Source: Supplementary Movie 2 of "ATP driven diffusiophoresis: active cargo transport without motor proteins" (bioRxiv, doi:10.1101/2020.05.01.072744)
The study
The authors reconstitute the E. coli proteins MinD and MinE, which form patterns on membranes, on flat supported lipid bilayers with no cells present. They ask whether and how these proteins affect unrelated membrane-bound molecules ("cargo"). The cargo is a DNA origami bar (110 x 16 x 8 nm) anchored to biotinylated lipids through a chosen number of streptavidin molecules; cargo-n carries n streptavidins.

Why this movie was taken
Patterns had already formed with 1 μM MinD (30% EGFP-MinD) and 1.5 μM MinE-His; a further 1.5 μM MinE-His was added directly before t = 0 s. Four columns, left to right: cargo-1, cargo-2, cargo-15, cargo-42, with a drawing of each cargo above (anchor sites, and side view on the membrane). Rows: MinD (EGFP, green), origami (Cy5, cyan), streptavidin (Alexa568, magenta; includes any not bound to origami). Confocal microscopy, about 14 s between frames; the printed clock runs from 0 to 401 s. Scale bars 50 μm.

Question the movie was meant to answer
What happens to the MinD, origami and streptavidin distributions after more MinE is added, and does this differ between cargoes?

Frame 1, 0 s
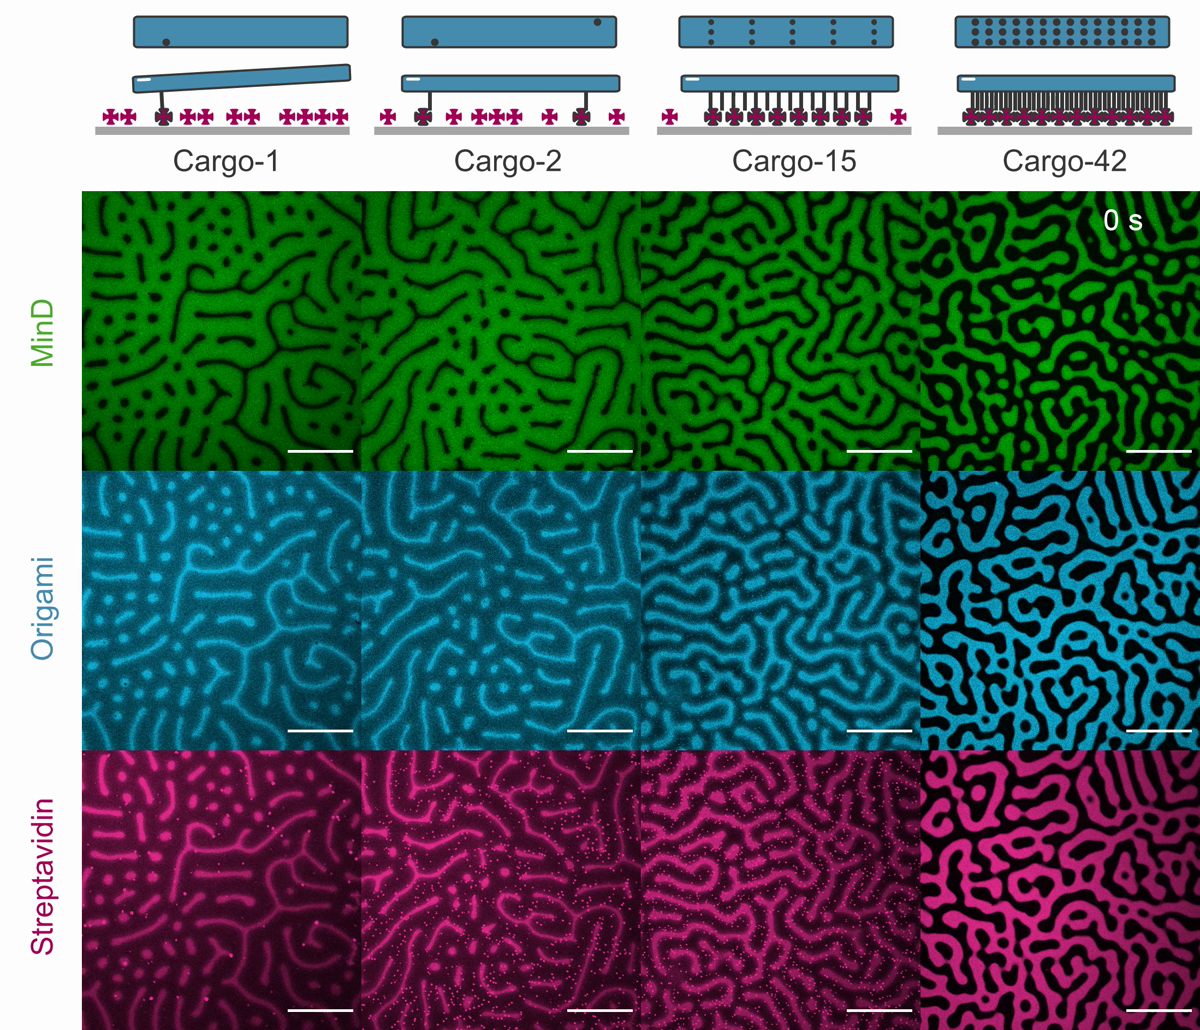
MinD and MinE are keeping the membrane sorted into MinD-rich and cargo-rich domains, with no cell present. From other work, MinD-ATP binds the bilayer cooperatively, while MinE is recruited by bound MinD and triggers ATP hydrolysis, releasing MinD to the solution to exchange nucleotide and rebind. The domains are therefore steady patterns held by continuous protein turnover. The origami has no known specific affinity for either protein, and its lipid-anchored streptavidins can diffuse in the bilayer.

In every column, origami and streptavidin gather where MinD is sparse. With cargo-1 and cargo-2, MinD forms a nearly continuous carpet and cargo fills narrow lines and spots, yet considerable origami signal remains under the carpet. Cargo-15 makes a denser labyrinth, and cargo-42 occupies broad, connected bands and is almost absent from MinD domains. Exclusion thus sharpens with anchor number, and the MinD pattern itself differs, so cargo may feed back on it. Streptavidin is also depleted from MinD areas with cargo-1, where much of it is probably origami-free. Scattered streptavidin puncta lacking origami counterparts are probably aggregates.

Doubling MinE to 3 μM should favour MinD detachment. The test is whether cargo redistributes as MinD does; at 0 s, no response can be judged yet.

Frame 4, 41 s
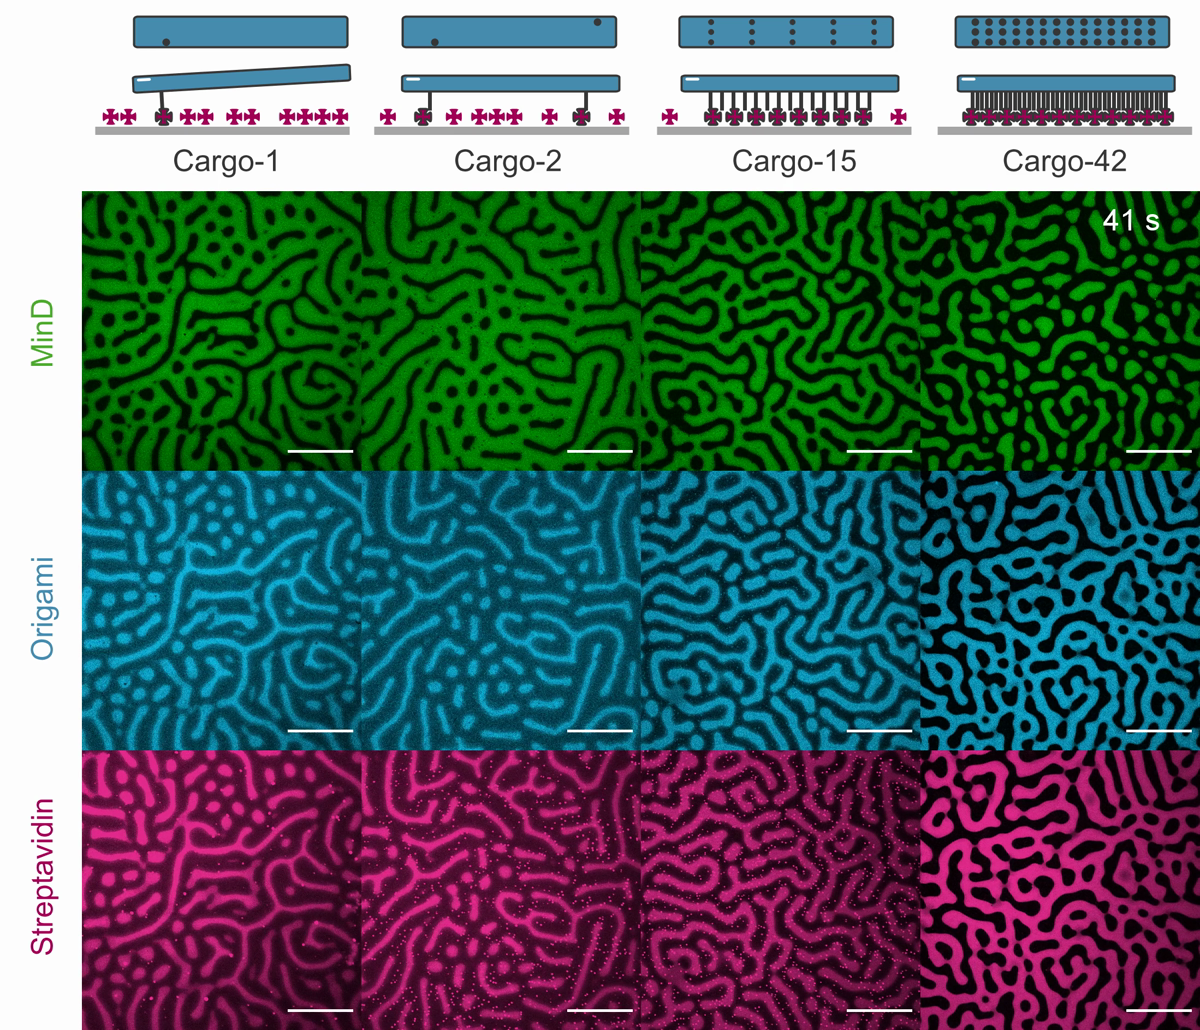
The added MinE is tipping the balance toward MinD detachment, so MinD domains shrink from their edges and cargo takes over the vacated membrane. With cargo-1 the narrow MinD-free lines and spots widen steadily by 13 s and 27 s, mostly in place, with some new gaps and bridges by 41 s; cargo-2 widens more modestly. MinD inside the remaining domains does not dim, so it is domain area that is lost. Cargo-15's MinD bands thin too, and origami beneath them falls from about 0.40 to 0.30 of the level outside, so MinD also excludes this cargo more fully.

Cargo-42 responds first. Its connected MinD bands neck and break mostly within 13 s, going from about 50 domains to 75, then 88 by 41 s. MinD area drops by about a tenth in the first 13 s and is already creeping back, so this was partly an overshoot. Some membrane that has just lost MinD carries only dim origami and streptavidin, and cargo-15 shows a few similar dim patches. Cargo therefore seems to lag behind MinD release, especially with many anchors. Differences in pace between columns could also reflect uneven mixing of MinE, since these are separate membranes.

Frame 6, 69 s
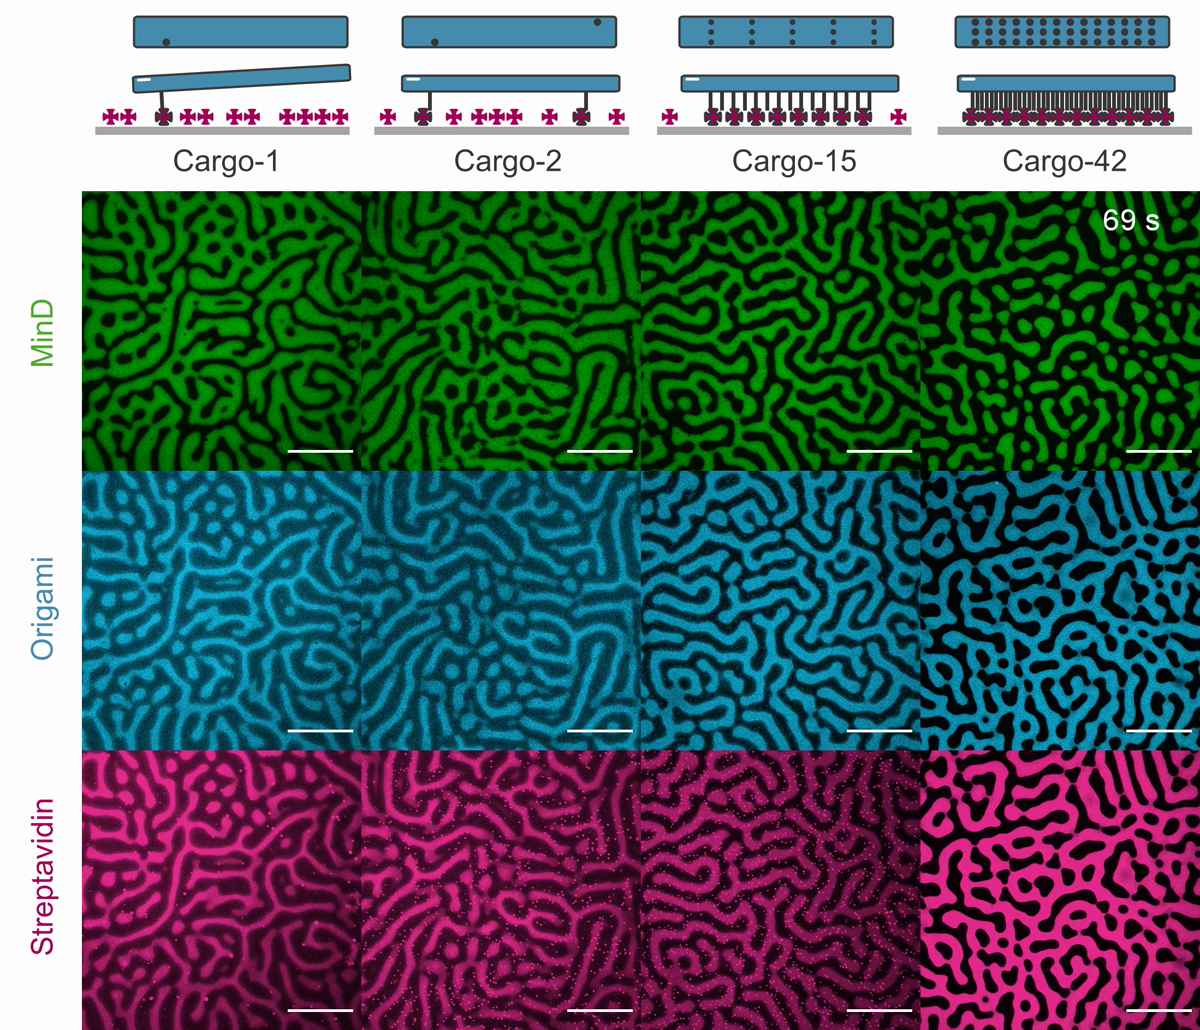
The extra MinE is now breaking up the MinD carpet on cargo-2, which had lagged. Between 41 and 69 s, existing gaps widen and new MinD-free lines cut through the carpet, especially in the middle of the field, leaving narrower MinD bands that are still mostly joined. This delayed, rapid change suggests that cargo-2's slow start was a matter of timing, perhaps MinE mixing, rather than a weaker response set by anchor number.

Origami and streptavidin build up along the new cargo-2 lines, but many are still faint and blurred beside the older ones. This fits MinD leaving first and cargo filling in by diffusion, so lag is probably not limited to many-anchored cargo.

On cargo-1, the gaps keep widening and some spots join into lines. Cargo-15's MinD bands thin about as much as cargo-1's, and origami beneath them keeps falling, to about a quarter of the level outside. Cargo-42 keeps its layout while MinD domains regain a little width, and its dim patches fill slowly. Cargo-42 streptavidin brightens everywhere without a matching origami rise, so this is probably optical rather than recruitment.

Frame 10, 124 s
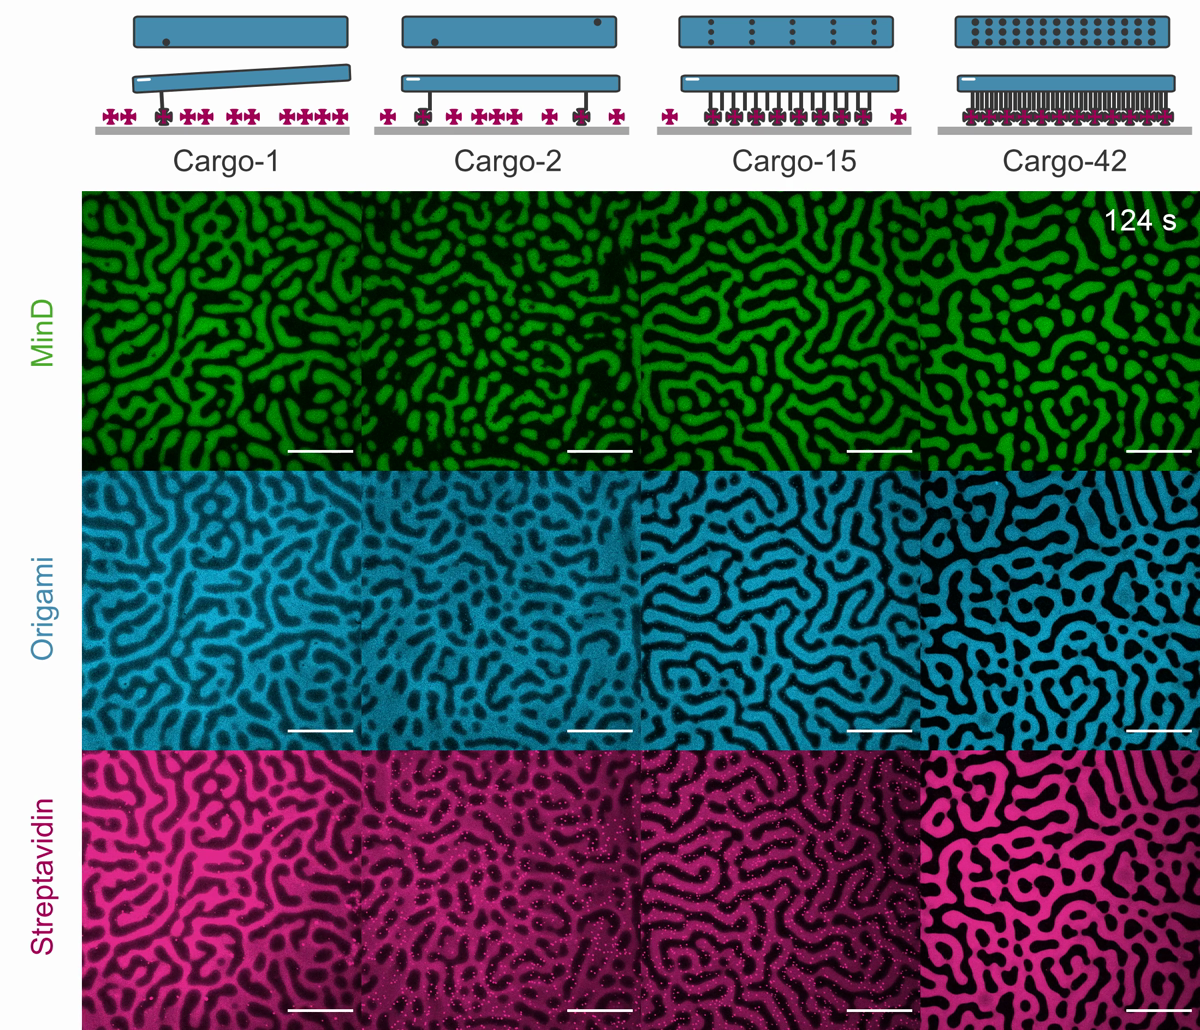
The added MinE is turning the cargo-2 pattern inside out: MinD, once a carpet around cargo lines, is now short islands within a connected cargo-rich membrane. The carpet falls apart most steeply between about 69 and 97 s, from fewer than ten MinD domains to more than eighty, and cutting continues more slowly to about 120 by 124 s. From about 110 s a few patches near the field edges lose MinD almost entirely. There, MinE-driven detachment probably outpaces cooperative rebinding. Local differences in MinE supply could explain why only some patches clear.

Cargo-2 origami and streptavidin spread into the vacated membrane. The origami-rich areas look more even but dimmer than the earlier lines, as expected if a fixed pool of anchored cargo spreads over more membrane. The largest cleared patches remain dimmer, consistent with diffusion lagging behind MinD release.

Cargo-1 moves the same way more gradually, its cargo lines broadening and joining as MinD forms short worms. Cargo-15 keeps its labyrinth look, but its single connected MinD network is cut into about fifty bands, and origami beneath them falls to about 0.17 of the level outside. Cargo-42 hardly changes, suggesting that its layout is close to settled at the higher MinE level.

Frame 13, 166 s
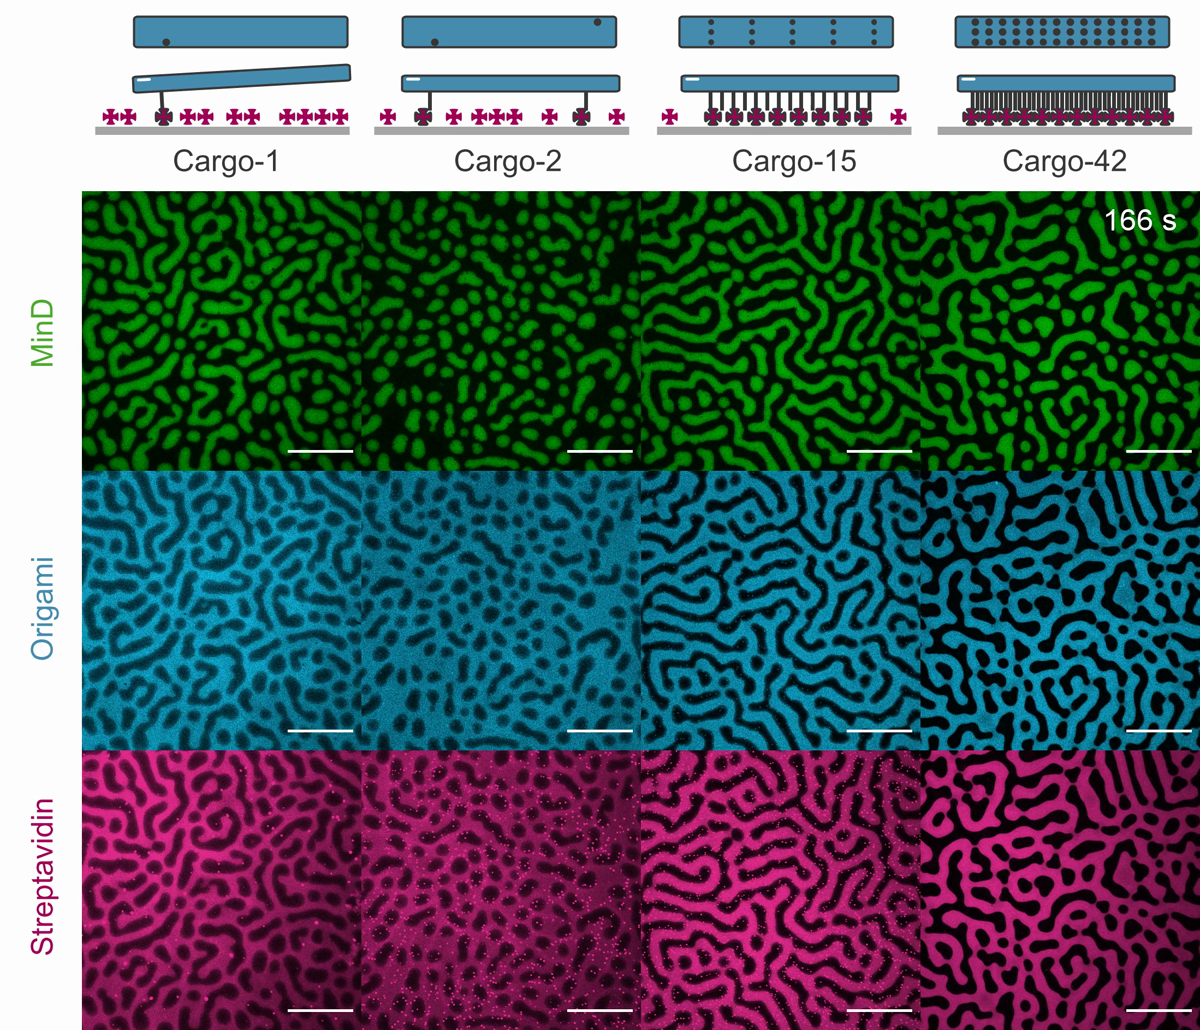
The cargo-2 membrane is moving from short MinD bands to isolated spots as the extra MinE keeps favouring detachment. Many elongated islands have shortened, split or rounded up since 124 s, mostly by 152 s, when MinD area stops falling at about half its starting value. The slowing suggests that MinE-driven release and cooperative MinD rebinding are approaching a new balance. Rounding probably reflects faster net loss at the tips than along the sides of each island.

Cargo-2 origami and streptavidin now form a continuous background around these spots. Origami in the large MinD-free patches is harder to tell from its surroundings, so diffusion seems to be catching up. Yet the holes under MinD stay shallow, at about 0.4 of the level outside, against 0.15 with cargo-15 and nearly nothing with cargo-42, supporting an anchor-dependent strength of exclusion.

Cargo-1 is now rearranging as much as cargo-2: its MinD worms thin and split from about 67 to 105 domains. Cargo-15 changes little and cargo-42 nearly holds its layout. Field-wide streptavidin jumps, including cargo-15's brightening, lack matching origami changes and are probably optical rather than recruitment.

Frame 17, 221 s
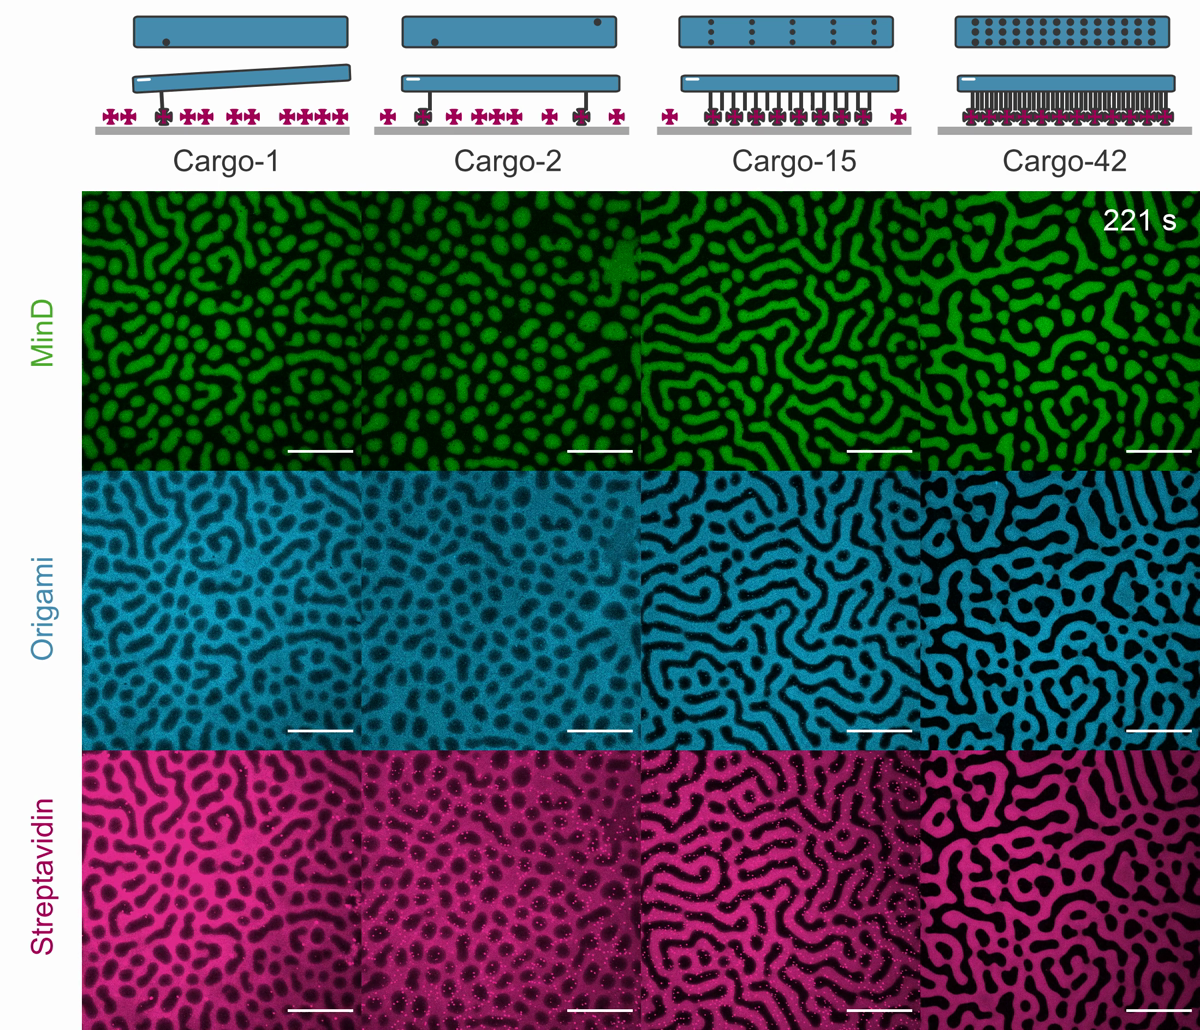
MinD on cargo-2 is now reclaiming membrane it had lost, so the strongest clearing was probably an overshoot. The remaining islands round into fuller, more evenly spaced spots, and the large gaps near the field edges narrow or gain spots. In one cleared patch, MinD returns as a broad, irregular area, faint by 194 s and distinct by 207 s. Bound MinD probably recruits more MinD there before MinE can restore a spaced pattern, though a local membrane defect could also favour binding.

Cargo-2 origami follows the new spots, but dims only slightly under the returning patch at 221 s, again consistent with MinD leading and cargo lagging.

Cargo-1 worms continue to shorten and break into spots, approaching the cargo-2 pattern, with origami and streptavidin joining into a continuous background. Cargo-15 cuts a few more MinD bands but stays a labyrinth; cargo-42 barely changes. Cargo-15 streptavidin dims at 180 s and recovers without an origami change, supporting the optical explanation.

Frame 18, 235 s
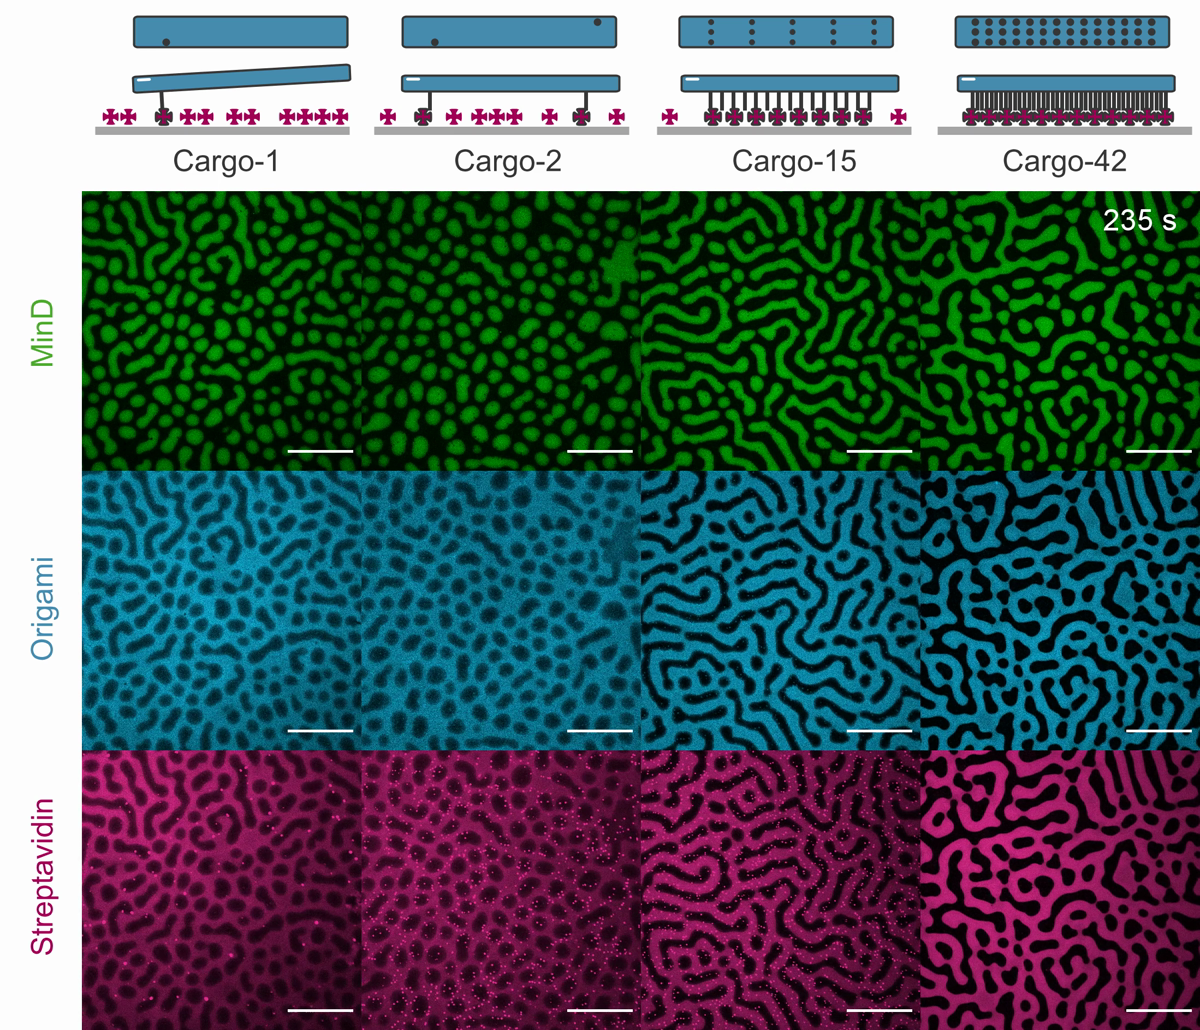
The Min system is now changing slowly, with little rearrangement in these 14 s. On cargo-1, most MinD worms and spots keep their positions with only slight shortening and reshaping, and cargo-2 spots also largely stay put. MinE-driven release and MinD rebinding therefore nearly cancel over this time, although individual proteins presumably still turn over.

The returned MinD patch on cargo-2 persists, and origami beneath it is more distinctly depleted than at 221 s, although MinD there has stopped rising. This supports MinD leading and cargo being displaced afterwards. Cargo-15 and cargo-42 hold their layouts.

Cargo-1 streptavidin dims strongly, in the same proportion under MinD and outside it and without a matching origami loss, so this is probably optical rather than unbinding. On cargo-2, diffuse streptavidin dims too, leaving the puncta easier to see. The puncta have kept the same places as MinD domains moved past them, so they are effectively immobile, as expected of aggregates stuck to the bilayer or its support. Roughly a quarter now lie inside MinD spots, which cover about 40% of the membrane, so some plainly escape the exclusion, while the rest sit outside or along domain edges.

